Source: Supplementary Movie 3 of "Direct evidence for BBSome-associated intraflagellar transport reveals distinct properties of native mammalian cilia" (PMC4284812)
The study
The authors use adenovirus, given into the nose of mouse pups, to express fluorescently tagged proteins in olfactory sensory neurons. They image the cilia of these neurons live in freshly dissected olfactory tissue, to study cilia structure and the transport of proteins in cilia. Each neuron has a dendritic knob at the tissue surface from which many cilia project.

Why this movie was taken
It is part of the basic description of the IFT machinery in these cilia. Two panels, labelled in the frames: left, IFT122:GFP (a component of the IFT-A subcomplex); right, IFT88:GFP (a component of the IFT-B subcomplex). Greyscale, GFP signal bright. Live TIRF microscopy, looking face-on at the tissue surface, in bath solution at 35 °C; mice at postnatal day 19 or later. Methods give 200 ms exposures and 5–10 Hz capture; the exact frame interval of this file is not stated. No clock is printed. A scale bar is drawn at lower left; its length is not given for the movie (10 µm in the matching figure images).

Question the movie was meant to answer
Where is each tagged IFT protein in the cilia, and does its signal move, and if so how?

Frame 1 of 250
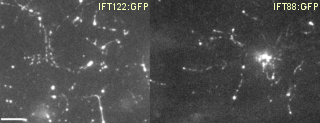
The cilia of olfactory sensory neurons are the cell's odour-detecting surface: from a knob at the dendrite's tip they spread over the epithelium, carrying odorant receptors and the cAMP signalling machinery. Cilia make no protein of their own, so they depend on supply from the cell. In other cilia, IFT particles assemble at the base into trains; kinesin-2 motors carry them along microtubules to the tip, and dynein-2 returns them. IFT-B, which includes IFT88, is chiefly tied to outward transport, and IFT-A, which includes IFT122, to return and membrane-protein entry, though both normally travel together. The movie asks whether this holds in native mammalian olfactory cilia.

At this moment both proteins sit inside cilia as discrete particles: IFT122 forms beaded rows along long, curving cilia, two running side by side, and IFT88 forms similar beads on thin cilia. One IFT122 cilium is labelled more continuously, perhaps from closely packed particles or higher expression. IFT88 is concentrated in one hazy cluster with short processes around it, probably a knob with its ciliary bases. Large IFT122 spots at the ends of some lines could be bases or tip accumulations. Viral expression is patchy and TIRF lights only what lies near the glass, so gaps need not mean absent cilia. One frame cannot show which particles move.

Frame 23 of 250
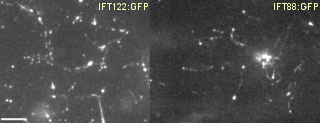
IFT trains are now travelling inside the cilia: over these 22 frames beads shift along tracks whose paths barely move, so cargo is moving within each cilium rather than the cilium bending. An IFT122 bead on the short arm beside the forked spot covers about half a scale-bar length and ends up against that spot. On one of the two side-by-side cilia, another runs a similar distance down the shaft to the bend. Beads elsewhere on that cilium creep less than half as far the opposite way, so traffic is probably already two-way.

IFT88 moves too. On the long thin cilium beside the knob, a bead runs about a third of a scale-bar length away from the knob and joins the spot at the cilium's far end. If the knob holds the ciliary bases, this is outward, probably kinesin-2-driven, delivery to a tip.

Such directed travel suggests motors on microtubules. The large spots stay in place, so they are probably bases, tips or stalled pools. The continuously labelled IFT122 cilium loses its brightest bead because that bead runs on along the shaft and out of view.

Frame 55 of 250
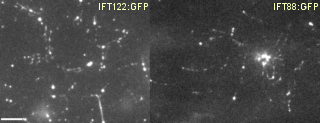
IFT122 now travels both ways at once on the curved pair of cilia ending at the large oval spot, as expected if kinesin-2 and dynein-2 share the microtubules. One bead runs toward the spot, covering about 0.8 scale-bar length, while a row of beads, including some that had been pressed against the spot, draws away at about a third to half that speed and leaves a gap. The two cilia lie very close here, so the opposing trains may not all share one axoneme.

At the forked spot, the bead that had reached it along the short arm does not stop: a bead leaves directly on the far side and runs down the track below at the same pace. This spot therefore probably overlies a cilium that passes beneath it. Slower beads climb the same track toward the spot.

IFT88 polarity is also becoming readable. A bright bead on a thin cilium lying farther from the knob moves about a third of a scale-bar length away from the knob, while other IFT88 beads shift much less, some slowly toward it. Fast outward and slow inward transport would explain this, and by analogy the oval IFT122 spot is probably a tip.

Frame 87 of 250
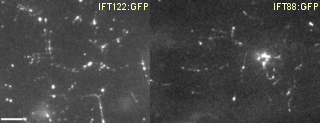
IFT122 is now leaving the oval pool. The pool stretches into its curved cilium, becomes two-lobed and ends with a bright particle beside it. The stretching begins before the bead running toward the pool comes near, so this is release, and it is slow, like the other beads moving away. If fast traffic is tipward, the pool is a tip sending off a returning train. The incoming bead meanwhile reaches the edge of the gap and fades among the beads there.

The track below the forked spot empties in two ways: slow beads climb into the spot, while one faster bead runs down, passes the small neighbouring cluster and continues beyond it. On the bent arm, a bright IFT122 train runs into the spot, and on the opposite arm a fainter one follows the route of the earlier bead toward it. Two cilia therefore probably meet here, one ending at the spot and one crossing it.

IFT88 leaves the knob along the thin cilium beside it: a bead covers just over half a scale-bar length and reaches the bright spot partway along. On another thin cilium the outward bead keeps its pace. IFT-B trains therefore run outward here, probably on kinesin-2.

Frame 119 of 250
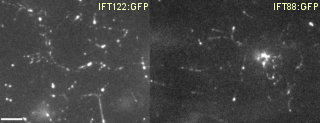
IFT122 trains are moving away from the oval pool at different rates. On its curved cilium, a bead well clear of the pool glides steadily farther away, while the particle released earlier creeps only about half as far and draws out into a streak, a lengthening train or several particles leaving together. Both are slow beside a train on the long straight part of the side-by-side pair, which travels the opposite way, toward the bend and the pool, more than twice as far in the same frames.

The forked pool receives material: a train along the bent arm reaches it, and a faint bead on the opposite arm closes on it, so the pool's edge appears to extend as they arrive. Slow beads on that arm move outward past the incoming one. Elsewhere a small IFT122 bead appears beyond a bright spot, closes the gap and merges with its edge. Such fast arrivals fit tips collecting outward trains.

On the long thin cilium away from the knob, the same IFT88 bead continues outward at an even pace, covering another 0.4 scale-bar length. Its steady one-way run supports motor transport of IFT-B.

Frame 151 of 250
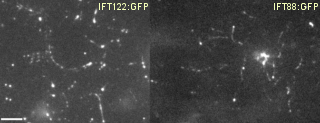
The continuously labelled IFT122 cilium now gives a very clear run: a bright particle rounds the bend and moves down the straight stretch, covering about one scale-bar length at a fairly even pace. A fainter particle follows the same way into the bend, and another faint one seems to climb the shaft against them. The cilium hardly moves, and diffusion would not give such a sustained one-way run, so a motor is probably pulling a compact train. The continuous label probably includes unresolved particles or tagged protein not in trains.

On the curved cilium, the oval pool keeps feeding its shaft. Released material spreads away and the pool lengthens again, while the bead farther out creeps only about a third as far as the bright train. On the long cilium of the same pair, a train runs toward the bend at more than twice that bead's speed. Speed here goes with direction: fast toward the pool, slow away from it, as different outward and return motors could give.

IFT88 repeats this polarity. On the long thin cilium the outward bead reaches the end spot, and other beads move out from the knob along its neighbouring cilia while slower ones creep inward.

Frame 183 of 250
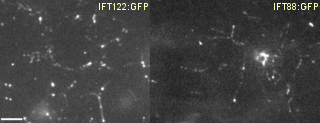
IFT122 traffic is now converging on the forked pool along its bent arm, with several trains moving the same way. The nearest closes steadily on the pool, briefly stretches its edge and merges. Behind it, another leaves the bead cluster at the bend and reaches a bead that has stayed put on the arm, while a fainter one covers the stretch beyond and reaches that cluster. Repeated arrivals with no matching fast departure below suggest that this arm's cilium ends at the pool, probably as a tip. The stationary beads may be docked or stalled material that trains pass.

Elsewhere an IFT122 particle runs about half a scale-bar length into another large spot and disappears into it. On a short process above the forked pool, an unusually bright, slow train closes on a large spot, making it two-lobed.

On the thin cilium beside the knob, an IFT88 bead leaves the bright spot partway along and runs more than half a scale-bar length toward the end spot. Another moves straight from the knob toward the spot at the end of a short cilium. Both are outward IFT-B trains if the knob end is the base.

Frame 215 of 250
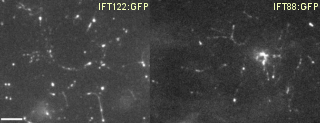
A bright IFT122 train now runs toward the oval pool along the curved cilium, against the slow beads leaving it. It forms where two beads close up into one, probably trains on the two side-by-side cilia overlapping, and covers over half a scale-bar length, its label alternately compact and drawn out. It has not yet reached the pool. Like earlier trains in this direction it is about twice as fast as those moving away.

Above the forked pool, the bright lobe merges into its spot, and a streak then emerges on the opposite side, detaches and moves off slowly in the same direction. The same train passing under the spot would explain this as well as release from a pool. On the forked pool's arm, another bead closes in and merges, leaving the arm nearly empty. A new IFT122 train also approaches the bend of the continuously labelled cilium, repeating the earlier run's direction.

The IFT88 bead beside the knob continues along the far half of its cilium toward the end spot. The train on the short cilium reaches its end spot, and a new outward run starts on the opposite side of the knob, as expected if bases there keep loading IFT-B trains.

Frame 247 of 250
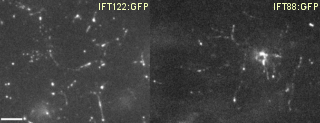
IFT122 again shows two-way traffic on the curved pair of cilia. The bright train finishes its run of just over half a scale-bar length and joins the oval pool's tail, while fainter beads behind it drift the opposite way, less than half as far. Kinesin-2 and dynein-2 trains passing along one axoneme would fit, though two cilia overlap here. IFT88 moves faster away from the knob than toward it, so by analogy this run is probably outward and the oval pool a tip.

On the continuously labelled cilium, another bright train rounds the bend and travels down the shaft, covering about one scale-bar length and stretching as it goes, while a fainter one follows into the bend. The same route used repeatedly points to regular train traffic. The forked pool stretches along its arm as a further train reaches it.

On the cilium beside the knob, the IFT88 bead followed from midway nears the end spot, and a slower bead farther back moves inward. On other thin cilia, IFT88 beads also run outward to their ends. IFT-B transport is therefore directional too.

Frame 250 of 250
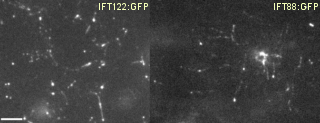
IFT122 trains make only small moves in these last three frames. At the oval pool, the joined bead loses its separate outline and the tail becomes a smooth taper, consistent with an arriving train being absorbed. On the continuously labelled cilium, the fainter follower edges into the bend, while the bright particle ahead hardly advances, perhaps a brief pause. The slow beads on the curved cilium and the IFT88 trains would shift too little in three frames to show.

Taken together, the movie shows both proteins as particles along cilia and in brighter spots, and both move in both directions. IFT122 makes sustained runs toward several pools and slower runs away. IFT88 runs out from the probable knob to end spots and creeps back at about a third of that speed. The shared fast-slow pattern suggests kinesin-2 outward and dynein-2 inward transport, with many of the pools at tips. IFT122 polarity rests on this analogy, as no knob is visible in its field. Because the two proteins are in separate fields, the movie cannot show whether IFT-A and IFT-B travel together.

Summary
Olfactory cilia depend on IFT trains, known from other cilia to be carried outward by kinesin-2 and back by dynein-2. Here, IFT122 and IFT88 appear as beads along nearly stationary cilia and as brighter pools; IFT88 is also concentrated at a probable dendritic knob (frame 1). Both proteins move in both directions throughout. IFT122 trains run toward the oval pool at about two scale-bar lengths per 100 frames (frames 1–80, 128–248), while others, including material released by the pool (frames 60–119), move away at less than half that speed. Trains repeatedly round the bend of the continuously labelled cilium and run down its shaft, at least six in all. At the forked pool, trains on the bent arm arrive and stop (about frames 86, 110, 168, 208 and 245), whereas those on the opposite arm pass through and continue beyond (about frames 25 and 125). IFT88 beads run out from the knob side to end spots (frames 1–20, 22–148, 143–250) and creep back about three times more slowly. The file's frame interval is not stated. If the bar is 10 µm, the captured 5–10 Hz would give roughly 1–2 µm/s for fast IFT122, above the 0.3–0.7 µm/s reported for mammalian cilia (PMC4171540), so the movie probably spans longer than 25–50 seconds.

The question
The movie largely answers this. Localization is clear: both proteins lie in beads along cilia and in brighter spots, with IFT88 also at a probable knob (frames 1, 55, 250). Both move in sustained, probably motor-driven runs, with opposing trains present at the same time on the same tracks; where two cilia overlap, I cannot always assign both to one axoneme. For IFT88, the fast direction is away from the knob and the slow one toward it, so anterograde is probably the faster. IFT122 has the same fast-slow pattern, so its fast runs are probably anterograde too, but no knob is visible in its field. Absolute speeds, motor identity and IFT-A/IFT-B co-transport remain unanswered.

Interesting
First, several IFT122 pools receive fast trains and release slow ones while staying in place, as a tip turnaround should. In Chlamydomonas, anterograde trains disassemble at the tip and rebuild as retrograde trains (PMC11349379). I am confident of exchange at the oval pool, moderately confident that it is a tip. Co-labelling basal bodies and axonemes, then bleaching a pool and following its recovery, would test this.

Second, speed goes with direction: IFT88 and IFT122 are both about two to three times faster one way. In cultured kidney-cell cilia the two directions are nearly equal (PMC4171540), so olfactory cilia may use or regulate their motors differently; overexpression could contribute. I am confident of the asymmetry here, unsure of its cause. Low-level endogenous tagging and motor inhibition would test it.

Third, one IFT122 cilium has near-continuous label, yet discrete particles still run along it. It may contain diffusing or densely packed IFT122 beside active trains. I am confident of the label, unsure of its cause. Bleaching a shaft segment would distinguish diffusive refilling from directed entry, and comparing cilia by expression level would test overexpression.

